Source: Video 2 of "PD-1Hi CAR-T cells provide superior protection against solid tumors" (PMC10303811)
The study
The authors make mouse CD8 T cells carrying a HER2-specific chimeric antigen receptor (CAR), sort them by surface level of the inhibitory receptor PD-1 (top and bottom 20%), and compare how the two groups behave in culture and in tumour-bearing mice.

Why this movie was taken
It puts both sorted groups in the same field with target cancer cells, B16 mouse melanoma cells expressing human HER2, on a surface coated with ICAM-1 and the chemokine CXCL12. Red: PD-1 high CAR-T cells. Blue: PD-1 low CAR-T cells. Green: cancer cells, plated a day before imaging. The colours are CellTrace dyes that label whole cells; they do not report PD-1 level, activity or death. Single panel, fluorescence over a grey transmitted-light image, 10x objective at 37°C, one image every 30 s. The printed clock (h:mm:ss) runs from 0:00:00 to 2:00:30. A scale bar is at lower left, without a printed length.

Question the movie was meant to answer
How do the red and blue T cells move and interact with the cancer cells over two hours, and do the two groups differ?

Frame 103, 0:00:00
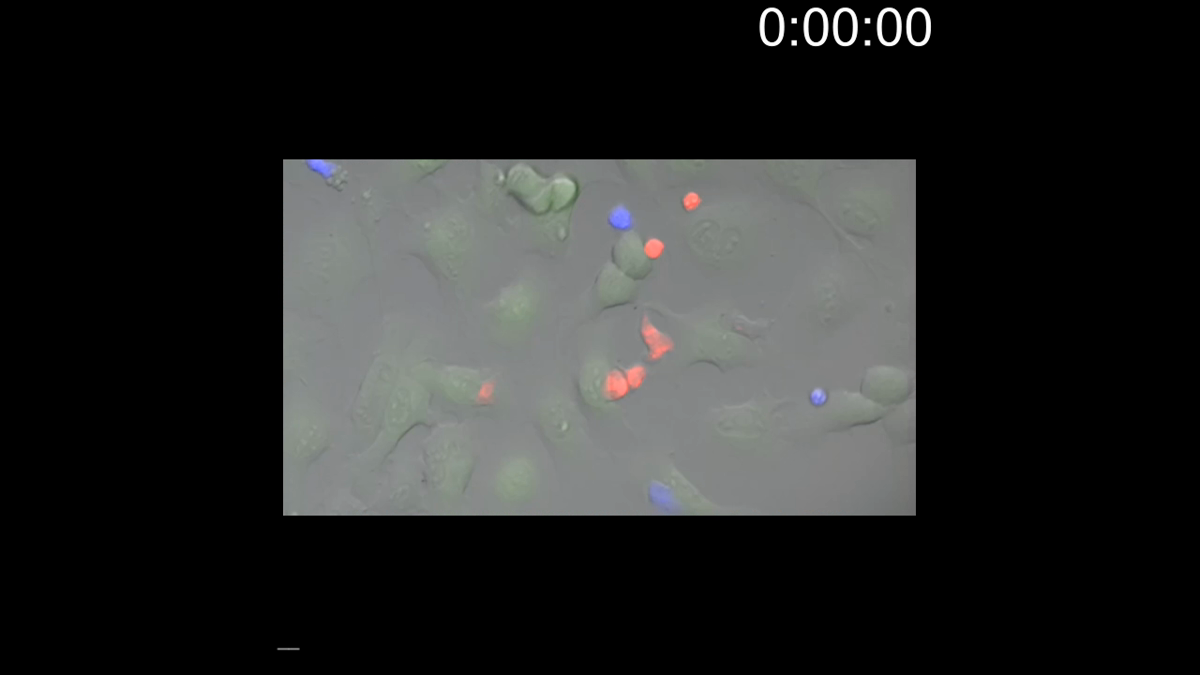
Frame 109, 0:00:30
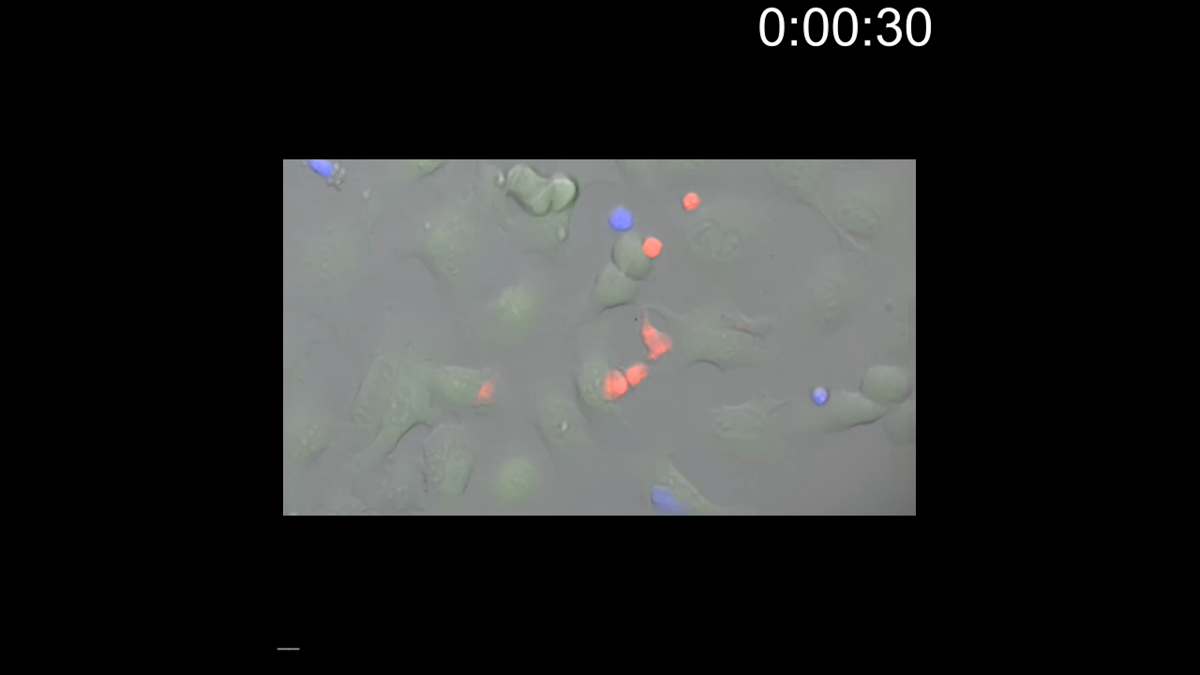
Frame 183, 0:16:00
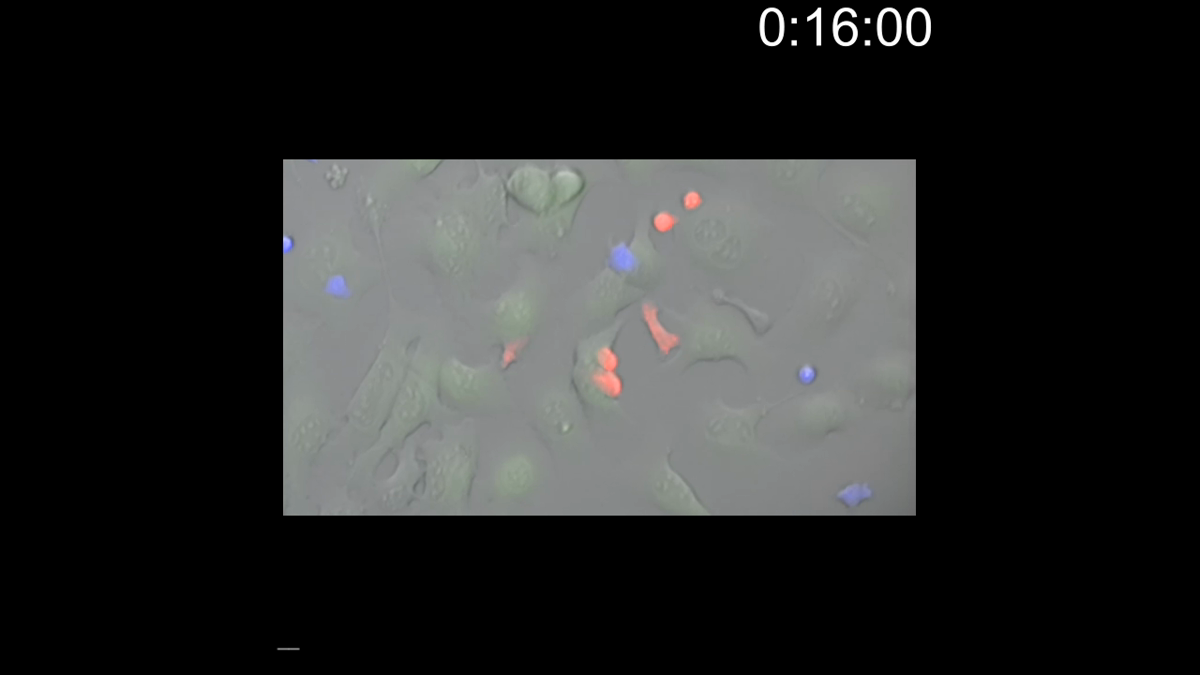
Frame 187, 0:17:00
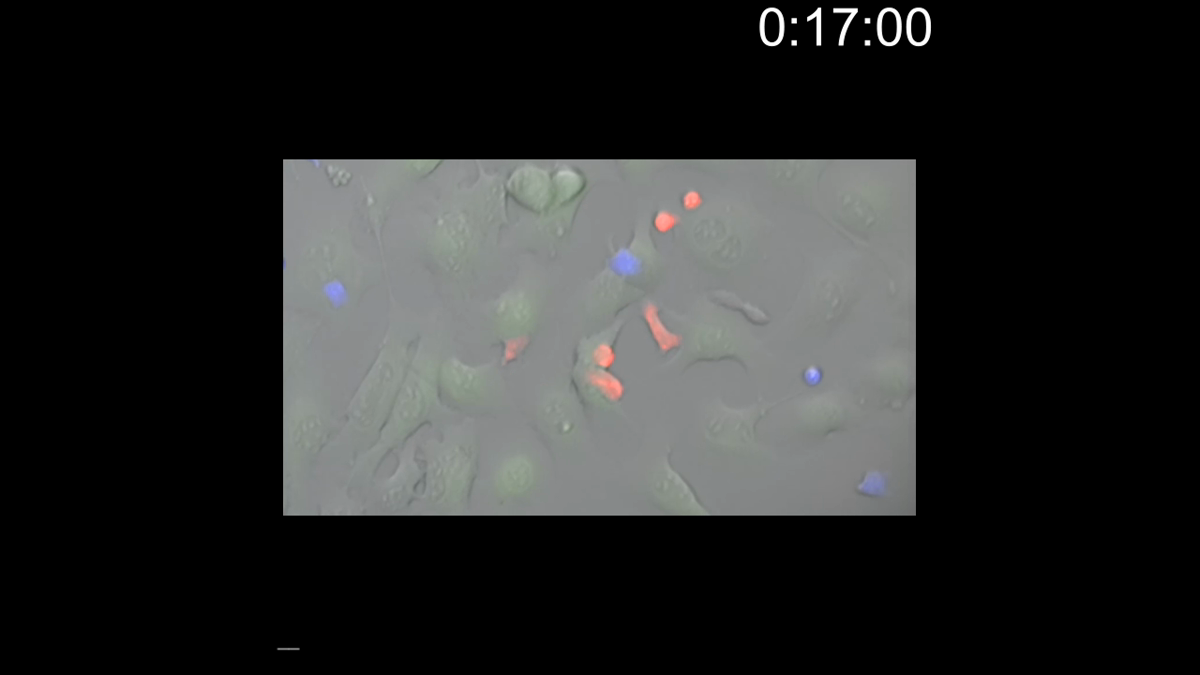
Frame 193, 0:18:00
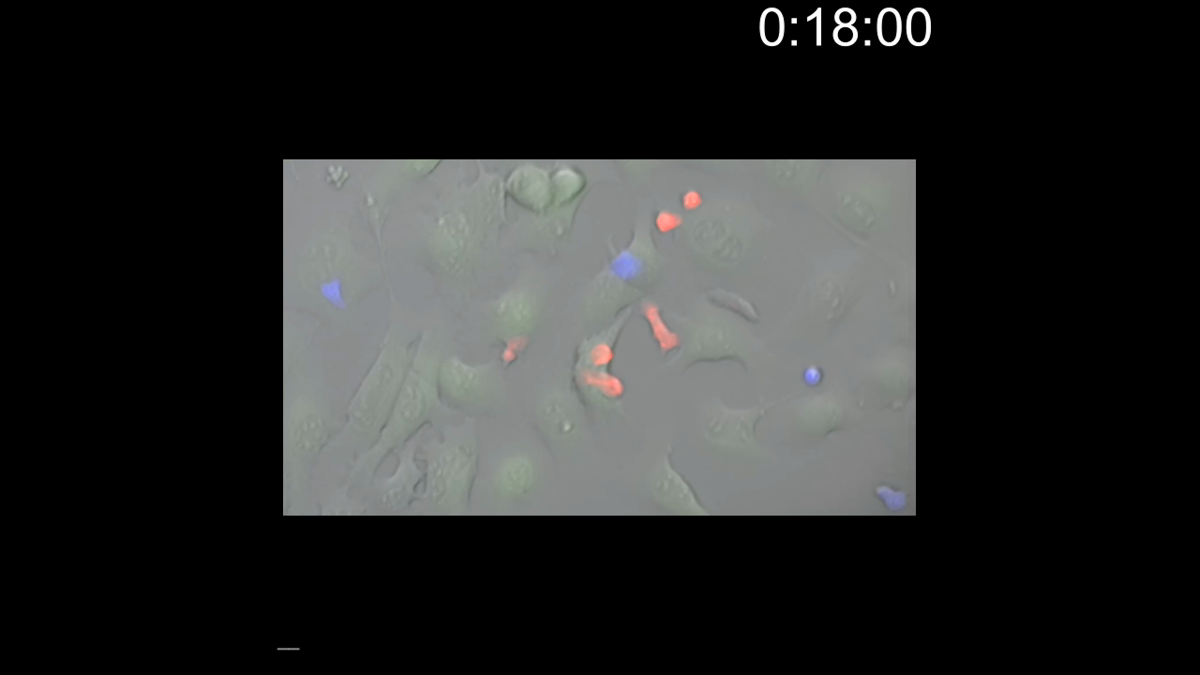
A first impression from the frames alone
The same two PD-1 high cells visit all four probable killings in turn. The notes treat each death separately, but following the cells links them. The two PD-1 high cells side by side at 0:00:00 hold the first target as it collapses. By 0:33:30 the larger is at the tail of the central target, which blebs from about 0:41, and it then flanks the third target before granules appear there. The smaller leaves the first corpse by 0:49:00, touches the central one and joins at the third. Both then return to the central corpse, and one of them overlaps the fourth target before it turns granular. The other long-lived PD-1 high cells show no such chain: the dim one is near one death, and the elongated one holds a target that stays spread. Serial killing by cytotoxic T cells is established. The inference is that killing here may belong to a small active subset, perhaps sister cells, rather than to the PD-1 high group, which would undermine a group comparison from this field.

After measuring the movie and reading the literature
Two T cells move from target to target
In one field, the same two PD-1 high CAR-T cells touched all four melanoma cells that broke down, but they were the only T cells seen touching two of the four, so the movie suggests local serial attack and does not show a special killer subset.

Three tests this claim needs are missing or failed. Nothing in the movie reports death or a lytic hit, there is no second field, and automatic tracking of the two cells separately failed. What follows is therefore about a pair, in one field, and about contact rather than cause.

The first reader linked four melanoma-cell collapses to one pair of PD-1 high T cells. In presence, that holds for 4 of 4. The pair can be followed by eye as a unit for almost two hours. Its combined red signal is mostly 700-750 units, except when a dim red cell joins its blob and for a 15% excess just after. Size suggests the larger and smaller cells keep their identities, but the trackers could not confirm it.

In ownership, it holds for 2 of 4. Target 1 collapses at 0:20-0:25 with only the pair on it. Target 4 turns granular from 1:48-1:50 after one member of the pair overlaps it, although an earlier brush at 1:31-1:36 had done nothing; a control patch did not change. Target 2 blebs at 0:41-0:43 with one member of the pair at its tail and a PD-1 low cell over its other end, which withdraws just before. The first debris is at the red cell's end, so both remain candidates. Target 3 begins to shed while the dim red cell lies over it and the pair is only reaching its edge.

The subset inference is not supported. With one to three red cells at each death, some pair would cover all four in 45-92% of random assignments, ignoring geometry. The targets are neighbours, so two slow cells working one patch would give the same pattern. At least two other red cells hold targets without killing, but such contacts are common for B16. In bulk, about 60% of PD-1 high cells degranulate, which does not suggest a tiny active minority. Nor is the paper's group comparison undermined: its killing difference comes from bulk assays. Sisterhood is untested.

The source paper arrows three of these events in Fig 3E, with the pair in each panel row, without linking them; the second target's collapse is not arrowed. Movies 1 and 3 cannot test the finding. Serial killing of neighbours, corpse holding and additive killing of B16 are published (PMC8410835), and multiple hitting can imitate a high-rate subset (PMC7386628). What is left is a modest caution: the three pictured deaths share the same two cells and one neighbourhood, so they are not independent examples.

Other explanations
1. A special active subset, perhaps sister cells (the reader's inference). For: at least two other red cells held targets without collapse. Against: under random contact with 5-7 red cells, SOME pair covers all four deaths in 45-92% of draws (ignores geometry, a rough guide); other T cells are candidates at 2 of 4; about 60% of PD-1 high cells degranulate in bulk (Fig 4H). Sisterhood is untested. About 10%. 
2. D delivered T3. For: D is on T3 before onset while the pair is at its edge; the Fig 3E arrow is on D's side. Against: the larger pair cell had brushed T3 earlier and both flank it as texture rises most. About 55% as main contributor. 
3. The PD-1 low blue cell delivered or shared T2. For: it overlies T2 for over 10 min and withdraws 1-2 min before blebbing. Against: first debris is at the red cell's end (f297-301). About 35%. 
4. Additive hits from several T cells: compatible with T1-T3; untested here. About 50% for at least one target. 
5. Identity exchange: within the pair not excluded (both automatic trackers failed); between the pair and D about 5-10%, as D is 2-4 times dimmer and visibly separate afterwards. 
6. Artefact or spontaneous death for all four: about 5%.

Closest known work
Nearest: PMC8410835 (opened by passages). Individual CTL serially kill neighbouring targets at low local density; 50% serial killers, 15% contact without killing; continued engagement with corpses; over 90% of single B16F10/OVA contacts are survived and hits add up. Same: neighbour-to-neighbour attack, corpse holding, non-killing contacts, B16. Differs: OT-1 cells in 3D with hit reporters, not PD-1-sorted CAR-T. 
PMC7386628 (opened by passages): describes the 'high-rate killer' subset proposal of Vasconcelos 2015 and shows by simulation that multiple hitting between identical cells can mimic it. 
PMC4288473 (opened; meeting abstract): serial versus single-killer CD19 CAR-T cells in nanowells. 
PMC7867409 and PMC9166723 (abstract openings seen in a check, not opened): unequal inheritance of lytic granules; T cell cooperation in spheroids. 
Left as new: only the link that the same pair is at all three arrowed Fig 3E events and at the un-arrowed fourth collapse.

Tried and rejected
Automatic tracking of A and B: first run mis-seeded and its numbers discarded; second run swaps the labels at T1, loses D at the cluster, and forward/backward runs disagree in 92 of 287 frames, so individual-cell identity is not claimed. Fixed-disc texture for T4 was contaminated by the drifting T1 corpse and was redone excluding it. Control patch ctrl1 lay on the image border and was discarded; ctrl2 drifted (0.9-3.0), so the fixed-disc texture is used only for sharp rises also visible by eye. The larger cell sometimes looks two-lobed; its signal is close to the elongated single cell's and no lasting third bright cell appears, so it is treated as one cell, without proof. The rounded upper-right target was rejected as a fifth death because it divides; one daughter spreads, the other stays rounded with red signal over or in it.

